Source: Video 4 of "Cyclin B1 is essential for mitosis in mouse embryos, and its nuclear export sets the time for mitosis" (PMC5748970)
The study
The authors film living preimplantation embryos from crosses of Cyclin B1 +/− mice, cultured in a multiwell imaging chip and genotyped by PCR afterwards, to test what Cyclin B1 and its location in the cell do in cell division.

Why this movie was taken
Okadaic acid (250 nM) inhibits PP2A, a phosphatase that opposes Cyclin B1–Cdk1. It was added to Cyclin B1-null embryos at the four-cell stage. Embryos were injected with mRNA for EB3-GFP (microtubules) and H2B-RFP (chromatin). The supplement lists Video 4 as EB3-GFP imaging; H2B-RFP is not listed for it. Left panel: fluorescence, grey, taken to be EB3-GFP; right panel: transmitted light, same embryo. The panels are unlabelled. Only some cells appear bright, perhaps because not all were injected. The null genotype is inferred from the text. Spinning-disk confocal, 63× objective; most movies in the study used 8 or 10 min intervals. The clock runs from 00:00 to 08:00, probably hours:minutes. No scale bar is visible.

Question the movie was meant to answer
How do the microtubules, the nuclear region and the cells behave over time in okadaic acid without Cyclin B1?

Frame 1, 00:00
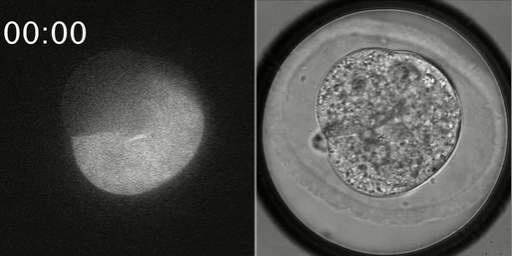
This is an early mouse embryo, its blastomeres pressed together inside the zona pellucida, with a small body in a surface notch that is probably a polar body. Normally, Cyclin B1–Cdk1 phosphorylates many proteins to drive G2 cells into mitosis: chromatin condenses, the nuclear envelope breaks down and microtubules are rebuilt into a spindle. PP2A removes many of these phosphates, so entry depends on kinase outrunning phosphatase. Embryos lacking Cyclin B1 are known to stop in G2 at the four-cell stage, once maternal supplies have presumably run out. Okadaic acid tests whether lowering PP2A activity lets the remaining kinases, perhaps Cdks with other cyclins, trigger mitotic events.

The cells now look like interphase cells: EB3-GFP, which binds growing microtubule ends, is spread through the cytoplasm with no spindle or asters in this plane. Its one concentrated structure is a short bar near the contact between cells, probably microtubules in a bridge left from the last division; in other mouse embryos such bridges persist and organise interphase microtubules. Blastomeres at one side carry much less EB3-GFP, so their microtubules are hard to judge. Rounded areas in transmitted light may be nuclei, but neither an intact envelope nor G2 can be confirmed here.

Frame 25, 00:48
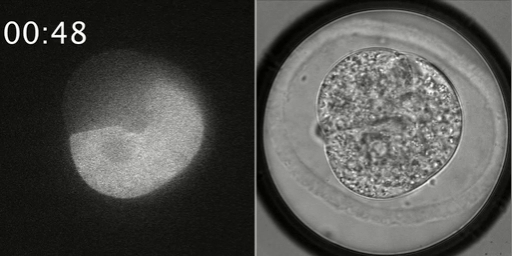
At least one strongly labelled blastomere still looks to be in interphase: EB3-GFP is partly excluded from a round area that emerges from about 00:24 and is clear by 00:48, when it holds roughly 13% less signal than the cytoplasm and matches a rounded structure in transmitted light. This is most likely the nucleus, and the exclusion suggests an envelope that still keeps cytoplasmic EB3-GFP out. It probably came into view as the nucleus moved or the focal plane shifted, since a large nucleus is unlikely to have formed anew this late after division.

The presumed bridge microtubules shorten but stay about as bright relative to the cytoplasm until 00:40, then almost vanish from the contact by 00:48. Losing the signal within one interval, while the nucleus is coming into this plane, fits the bridge leaving focus at least as well as gradual disassembly. Lower PP2A activity could also destabilise such microtubules by leaving their associated proteins more phosphorylated, but this is not established.

No spindle or aster forms, and the cells keep their broad contacts. Any okadaic acid effect on kinase–phosphatase balance has not yet produced visible mitotic entry.

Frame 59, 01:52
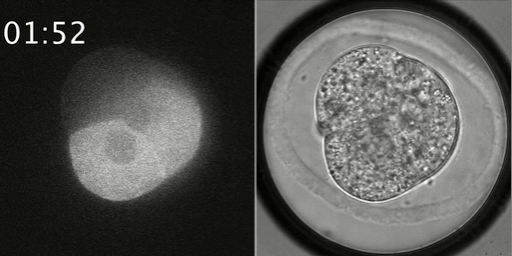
The labelled blastomere is still in interphase nearly two hours into the recording. Its nucleus keeps excluding EB3-GFP, and the edge of that exclusion sharpens to a smooth round outline by about 01:28 and persists to 01:52. If the envelope had broken down, cytoplasmic EB3-GFP should have flooded in, so the barrier is probably intact. The sharpening more likely reflects the nucleus becoming better centred in the focal plane than nuclear growth. EB3-GFP otherwise remains diffuse, with no aster or spindle.

The embryo's outline flattens slightly where the two bright blastomeres meet, and a faint seam appears there late in the interval. Their cortices may be starting to tense and round up, as phosphatase inhibition could cause by leaving contractility and adhesion regulators more phosphorylated, but small cell movements would look similar.

Remaining kinase activity has therefore not yet visibly overcome the G2 block. In cultured neuroblastoma cells okadaic acid rounds cells within about an hour (PMC3721204); how quickly it acts inside these blastomeres cannot be read from the movie.

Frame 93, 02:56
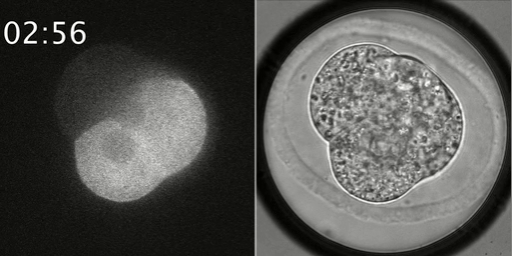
The blastomeres are now rounding up and loosening their contacts. The clefts between them deepen slowly at first, then clearly between 02:40 and 02:56, and the weakly labelled cell bulges too; the centres of the two bright cells have moved about a fifth further apart since 01:52. This strengthens the earlier suggestion of cortical tensing over simple cell movement. Okadaic acid, which can inhibit PP1 as well as PP2A, rounds cells and breaks cell–cell contacts in other cell types as cytoskeletal proteins become hyperphosphorylated (PMC3721204), so a tighter cortex or weaker adhesion is likely here. Mitotic cells also round, but the drug could do this without mitosis.

The nucleus of the labelled blastomere keeps EB3-GFP out of a smooth round area, and a smaller ring inside it in transmitted light, clear around 02:16 to 02:40, is probably a nucleolus. The ring is hard to make out by 02:56, but the exclusion is as strong as before, about 17% below the cytoplasm. The envelope therefore still appears intact, and the nucleolus has more likely left focus as the cell rounds than disassembled. No spindle or aster has formed.

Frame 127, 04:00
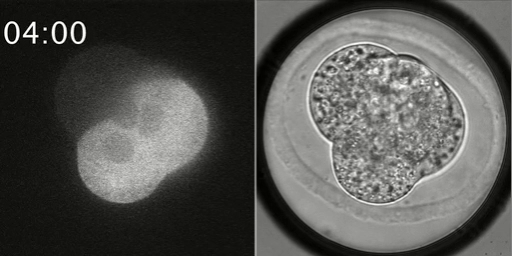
The labelled blastomeres are still in interphase four hours in, and both now show an area that keeps EB3-GFP out. In the first, the nucleus stays round and excludes EB3-GFP to an almost constant degree through 04:00, so its envelope still seems to be a working barrier. In its bright neighbour, a fainter excluded area is just traceable from about 03:04, becomes clear by 03:28 and persists. By 03:52 its signal is as low as in the first nucleus, so it is probably a second nucleus moving into the plane as the cell changes shape.

The cells hold the rounder shape they had reached by about 03:00, with the bright pair's spacing almost unchanged and only slight deepening of the clefts, while both excluded areas persist. The shape change has therefore run ahead of any visible nuclear breakdown, which favours a direct effect of phosphatase inhibition on cortex or adhesion over ordinary mitotic rounding. EB3-GFP remains diffuse, without asters or spindle. Early chromatin condensation inside the nuclei cannot be judged without H2B-RFP.

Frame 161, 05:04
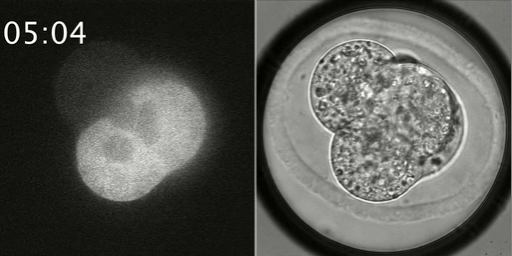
The blastomeres change shape unevenly while their nuclear regions still hold EB3-GFP out, so cell shape continues to change ahead of any visible nuclear breakdown. The clearest change is at the weakly labelled cell: its cleft with the first bright cell deepens, and between about 04:32 and 04:48 a curved boundary appears where its cytoplasm had looked continuous with its neighbours'. This fits a cortex gaining tension or adhesion weakening, as raised phosphorylation under okadaic acid could produce. The two bright cells do not separate further; they settle slightly back together, their centres about 10% closer by 05:04. Loosening is therefore not uniform across the embryo.

The first bright cell's nucleus stays round to 05:04. In its neighbour, the excluded area becomes more distinct and oval from about 04:16, matching a ring in transmitted light that is probably a nuclear or nucleolar outline. By 05:04 that area is narrower and less regular and the ring is hard to find. Its EB3-GFP level stays close to that of the first nucleus, so a nucleus being squeezed or cut off-centre fits better than an envelope that leaks. No aster or spindle has formed, so mitotic entry remains unshown.

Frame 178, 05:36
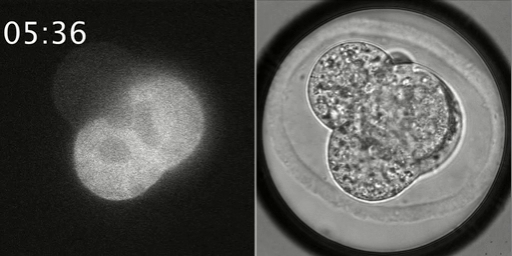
Both labelled blastomeres still hold EB3-GFP out of their nuclear regions, so nuclear envelope breakdown is still not evident five and a half hours in. The first cell's nucleus remains rounded, slightly flattened, and excludes EB3-GFP to nearly the same degree. Its neighbour's excluded area remains narrow and elongated without filling in, so its shape at 05:04 was more than a one-frame blur. The nucleus may be squeezed or deformed, or cut off-centre by this plane, but continued exclusion weakens the idea that its envelope was failing.

In transmitted light, the dark clumps near that neighbour's outer edge give way to a smooth curved band, with a crescent of cytoplasm outside it that still carries EB3-GFP. The band is probably the border of a fourth, poorly labelled blastomere lying over the bright one and becoming rounder, so that its edge stands out as a circular arc. That makes it another sign of rounding rather than a rearrangement of organelles inside the bright cell.

The weakly labelled cell rounds slightly further, exposing more of the presumed polar body. The spacing of the two bright cells hardly changes. EB3-GFP forms no aster or spindle.

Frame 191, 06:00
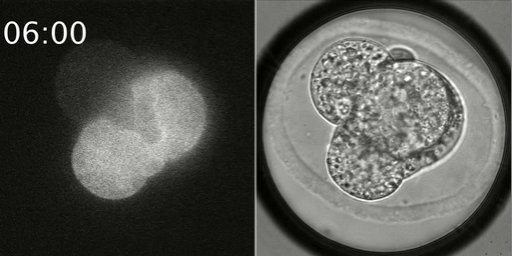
The first bright blastomere has very probably broken down its nuclear envelope, the first sign here of a mitosis-like nuclear change. Its nucleus still excludes EB3-GFP at 05:36, keeps only a trace of exclusion at 05:44, and matches the surrounding cytoplasm from 05:52. Cytoplasmic EB3-GFP flooding in through a failed envelope would do this within minutes. The first step is unlikely to be a focal shift, because granules in transmitted light stay nearly the same between 05:36 and 05:44. In human cells lacking cyclin B, Cdk1 with cyclin A can drive mitotic entry when PP2A-B55 is inactivated, and envelope breakdown is the last barrier (PMC7265243). Okadaic acid may act in a similar way here. No aster or spindle has followed.

Just afterwards, between 05:44 and 06:00, the two bright cells separate sharply, their centres moving about a fifth further apart after being nearly steady since about 05:00. Faster rounding right after envelope breakdown fits a mitotic change in the cortex, added to the earlier loosening.

The neighbour's excluded area lengthens into a narrow band with brighter edges but keeps a nucleus-like EB3-GFP level. It is probably a deformed nucleus, although a poorly labelled cell pressed between its neighbours could look similar.

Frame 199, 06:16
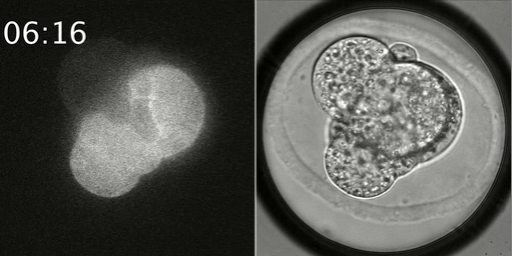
The labelled blastomere's neighbour is now concentrating EB3-GFP along one side of its excluded band, the first sharp local signal since the presumed bridge faded. A weak edge at 06:00 becomes a continuous line by 06:08, then brightens with a short side branch by 06:16. The line is more than 10% brighter than the cytoplasm on either side, so two diffuse cytoplasms overlapping would not be enough to make it. Microtubules are probably growing or bundling there, against the side of a deformed nucleus or beneath the cortex of a cell contact. In another embryo of this study (Video 5, treatment not labelled), EB3-GFP likewise forms bright, irregular lines around the chromosomes after nuclear exclusion is lost. The line here has no poles or focused ends, so it is not a recognisable spindle, and a contact between cells seen edge-on is still possible because it runs toward their outer cleft.

The first blastomere's former nuclear region stays filled, which supports envelope breakdown. Still no aster appears there. The weakly labelled cell looks rounder and the presumed polar body stands out more, so contacts probably continue to loosen.

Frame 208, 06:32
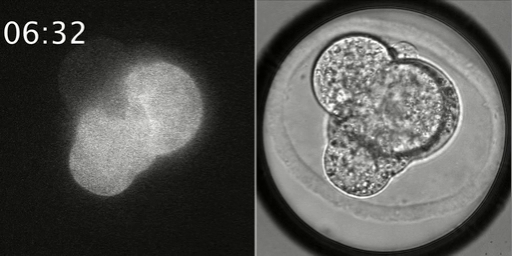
The neighbour's excluded band is disappearing: it partly fills in by 06:24, and by 06:32 EB3-GFP is similar on both sides of the line beside it. If the band was a deformed nucleus, as its EB3-GFP level suggested, its envelope has now broken down roughly 40 minutes after the first cell's. A labelled cell sliding into this plane, or a poorly labelled one withdrawing from it, would look similar, and the cells are still moving.

The line outlasts the band and at 06:32 remains about 14% brighter than the equal signals on its two sides. EB3-GFP is therefore truly concentrated there, most simply on bundled microtubules or along the cortices of a cell contact. It shortens by 06:32, and its upper part becomes a diffuse patch. With no focused poles or radiating fibres it is not a recognisable spindle or aster.

The first blastomere's former nuclear region stays filled, still without microtubule reorganisation. The weakly labelled cell keeps its round shape, while the outer cleft between the bright cells becomes shallower, so loosening is not uniform. The presumed polar body also looks less distinct, consistent with cells moving or focus changing.

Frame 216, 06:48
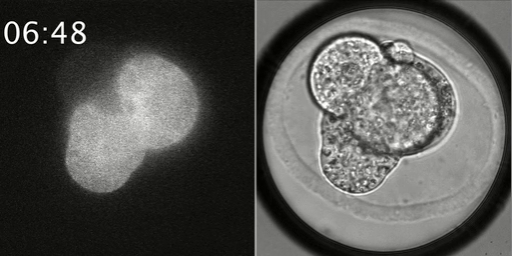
EB3-GFP near the junction of the two bright blastomeres spreads from a line into a broad, soft patch by 06:40, which stays there to 06:48 without losing brightness. The signal is thus being rearranged rather than lost: microtubules bundled along the line may have become disorganised, or a cell contact may have tilted from edge-on to oblique as the cells move. The patch has no fibres or poles, so it is not a recognisable spindle or aster. If these are microtubules released around a broken-down nucleus, they are failing to focus into a bipolar array; in human cells, events after envelope breakdown need cyclin B–Cdk1 (PMC7265243).

The blastomeres go on rounding, and the outer cleft between the bright cells sharpens again, so its shallowing at 06:32 was temporary. Their spacing increases only slightly.

In the weakly labelled cell, a ring-shaped structure appears in transmitted light by 06:40 and is clearer at 06:48. It is probably a nucleus or nucleolus coming into focus, which would suggest this cell has not lost its nuclear organisation, though too little EB3-GFP is present to test the envelope. The first bright cell's former nuclear region stays filled, still without visible spindle assembly.

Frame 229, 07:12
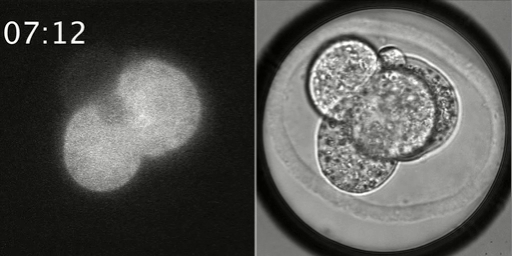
The blastomeres are now close to spherical, so cell shape remains the clearest response to okadaic acid, probably through altered cortical tension or adhesion. The lower bright cell rounds up and the EB3-GFP-poor notch beside the weakly labelled cell deepens by 07:12, when that cell's border also sharpens. The centres of the two bright cells hardly move, so this interval is more reshaping than separation.

The overlapping blastomere's large round outline now stands out clearly over the junction of the bright cells, and the crescent outside it contains granules and lies within EB3-GFP signal, as expected for the bright cell beneath. 

The ring in the weakly labelled cell blurs by 06:56 and is lost by 07:12. Its nucleus or nucleolus may be disassembling, but it was visible only briefly, so leaving focus is equally plausible. EB3-GFP stays concentrated in the patch at the bright cells' junction, narrowing to a brighter spot at 07:12. This may be the remnant of the earlier line, perhaps disorganised microtubules, but it still forms no recognisable aster or spindle.

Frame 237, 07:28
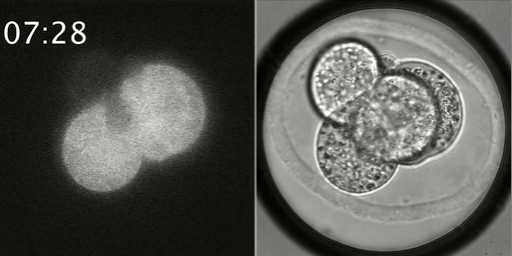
The blastomeres are separating again and sliding over one another. The EB3-GFP-poor notch between the bright cells gains a sharper edge by 07:20 and deepens slightly by 07:28, while the outer bright cell shifts away from the weakly labelled one and its centre moves about 5% further from the lower bright cell's. The weakly labelled cell's border with the overlapping blastomere becomes a clearer, straighter seam, and the presumed polar body is partly hidden as its neighbours move. Altered cortical tension or weakened adhesion under okadaic acid still explains this best, and the notch is more likely a gap or poorly labelled cytoplasm than a nucleus.

The EB3-GFP concentration at the junction, which had persisted since the line formed at about 06:08, largely disperses by 07:20, leaving only a soft brightening. If it was a disorganised microtubule array, it has come apart after roughly an hour without becoming an aster or spindle; a moving contact could also end this way. No nuclear exclusion returns in either bright cell, which is compatible with envelope breakdown, yet no spindle follows. Whether chromatin has condensed cannot be judged.

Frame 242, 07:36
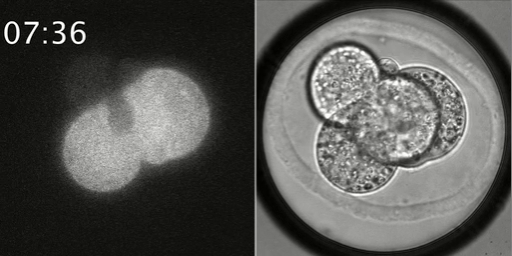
The blastomeres keep sliding apart. The outer bright cell shifts further outward between 07:28 and 07:36, and the EB3-GFP-poor notch beside it lengthens into a smooth, finger-shaped area. The notch still opens toward the weakly labelled cell and is brighter than the medium outside, so it is probably poorly labelled cytoplasm, or a gap with out-of-focus signal from cells above and below. A nucleus would more likely be enclosed on all sides by labelled cytoplasm. The presumed polar body is exposed again, and the seam between the weakly labelled and overlapping cells softens, so the cells are still changing position. This remains consistent with altered cortical tension or adhesion under PP2A inhibition.

A faint EB3-GFP spot appears near the outer bright cell's edge at 07:36. It could be a small microtubule cluster, but it has no radiating fibres and is seen only once. Neither bright cell shows a spindle or a clear return of nuclear exclusion.

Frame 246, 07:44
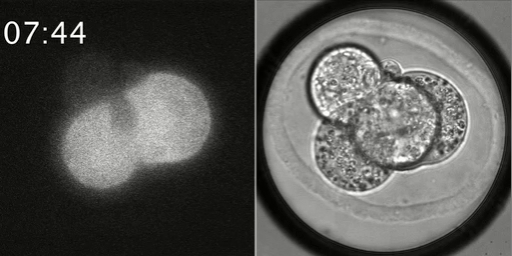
The overlapping blastomere is rounding up over its neighbours. By 07:44 its border is nearly a complete circle, and it is traceable where it had blended into the lower bright cell at 07:36. A tenser cortex or weaker adhesion under PP2A inhibition still fits best, although part of the sharpening could come from the cell rising or focus shifting. A dark streak across this cell lengthens. It could be the contact between the bright cells seen through it, and it is not evidence of a cleavage furrow because the cell's outline stays smooth.

The EB3-GFP-poor notch becomes shorter and softer-edged, as expected if labelled cytoplasm shifts around a gap or poorly labelled cell; this again argues against a nucleus. The faint spot near the outer bright cell's edge is gone, so it was not a lasting microtubule cluster. EB3-GFP remains diffuse in both bright cells, without a spindle, asters or renewed nuclear exclusion. If the first cell's envelope did break down, nearly two hours have passed without visible spindle assembly in this plane.

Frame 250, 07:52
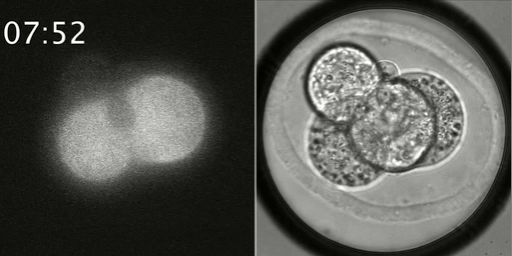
The blastomeres hold their nearly spherical shapes, with no convincing further separation. The two bright cells now meet across what looks like a dimmer junction and the EB3-GFP-poor notch between them broadens and softens, but the lower bright cell's edge blurs at the same time and transmitted-light detail becomes less sharp. The plane has probably shifted to cut the cells at a different height, since their centres appear slightly closer than at 07:44 rather than further apart. The earlier rounding therefore persists, but no new loosening can be read from this step.

The overlapping blastomere keeps its round, unbroken outline but loses the dark streak, which therefore was not a lasting furrow. A small ring with a dark centre becomes visible near its upper edge. It could be a vesicle or a nucleolus, but one frame cannot separate these.

EB3-GFP remains diffuse in both bright cells, without a spindle, aster or enclosed nuclear exclusion, so the rounded state is maintained without visible microtubule reorganisation.

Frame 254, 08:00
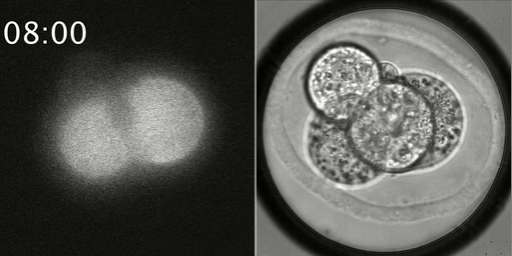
The two bright blastomeres stay rounded and in contact, without measurable further separation; their centres again appear a little closer. The EB3-GFP-poor notch between them narrows and extends along their junction as a dim seam, but both cells' edges, especially the lower one's, are blurred. A plane now cutting the cells at another height, or the pair tilting, explains this better than renewed loosening. The seam still fits a gap or poorly labelled cytoplasm better than a nucleus.

The overlapping blastomere stays round and unfurrowed. The small ring near its upper edge is no longer clear, while another ring stands out near its lower edge, more like vesicles passing through focus than a stable nucleolus.

Eight hours in, rounding and loosened contacts are the firmest responses seen here. Abrupt and lasting loss of nuclear exclusion in the first bright cell makes envelope breakdown very probable, and its neighbour may have followed. EB3-GFP gathered transiently at the bright cells' junction but never formed a recognisable spindle or aster in this plane. Without Cyclin B1, lower PP2A activity may permit some mitosis-like changes without visible spindle assembly.

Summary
Entry into mitosis depends on Cdk activity outrunning phosphatases such as PP2A. Without Cyclin B1, mouse embryos stop in G2, and okadaic acid tests whether lowering phosphatase activity lets remaining kinases act. At 00:00 the blastomeres share broad contacts, with EB3-GFP diffuse except for a presumed bridge remnant that is lost from view by 00:48. The first bright cell's nucleus excludes EB3-GFP from about 00:24. Clefts deepen clearly by 02:56, then the bright pair's spacing holds or slightly reverses until about 05:44. Between 05:36 and 05:52 the first cell loses nuclear exclusion, very probably through envelope breakdown, and by 06:00 the bright cells have moved apart by about a fifth. The neighbour's excluded area, probably a deformed nucleus, fills by 06:32. An EB3-GFP line beside it appears at about 06:08, broadens into a patch and largely disperses by 07:20. Separation peaks near 07:36; blur from a probable change of plane limits the last frames. Raised phosphorylation of cortical and adhesion regulators is a likely cause of the early rounding. No spindle, aster or cleavage appears in this plane.

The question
This movie answers the question partly. The cells' response is clearest: they round and loosen their contacts in two main steps, compared across 00:00, 02:56, 05:36, 06:08 and 07:36. The first bright cell's nuclear region holds about 15–18% less EB3-GFP than its cytoplasm until 05:36 and none less from 05:52; transmitted-light detail hardly changes at the first step, so envelope breakdown is very probable, though unproven without chromatin or envelope images. The neighbour's breakdown at about 06:24–06:32 is less certain. Microtubules form no recognisable spindle or aster through 08:00, although one plane and diffuse EB3-GFP could hide small structures. In Video 3 of the study, null embryos also round up, and their chromatin condenses by about 04:20. In Videos 1 and 2, null embryos stay at four cells, with nuclei that do not lastingly condense. The treatments are not written on those movies, so drug dependence cannot be concluded from this movie alone. Cells lacking cyclin B can enter mitosis when PP2A-B55 is inactivated but cannot complete division (PMC7265243), which fits this outcome.

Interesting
1. Rounding has two phases. The first is clear by 02:56, nearly three hours before nuclear exclusion is lost; the second follows that loss within about 15 minutes. Okadaic acid may first loosen the cortex and adhesion directly, as in other cells (PMC3721204), and mitotic kinase activity may then add mitotic rounding. I am confident of the order in this embryo, not of the causes. Cdk or ROCK inhibitors, with myosin and E-cadherin imaging, would separate these routes.

2. An EB3-GFP line beside the neighbour's excluded band is 10–15% brighter than the cytoplasm on both sides, broadens into a patch and lasts about an hour. It is probably a disorganised microtubule bundle formed around envelope breakdown, resembling lines over scattered chromosomes in Video 5, but EB3-GFP along a cell contact could look similar. Low to moderate confidence; a membrane marker, H2B-RFP, z-stacks and nocodazole would decide.

3. The cytoplasm looks coarser, with dark granules or vesicles obvious in several cells by 04:00. Organelles may be clustering or swelling as phosphorylation rises, or because the cells are stressed. Low confidence, since overall texture contrast rises only modestly by about 03:00, then plateaus and varies with focus. Organelle and viability markers in treated and untreated embryos would test it.

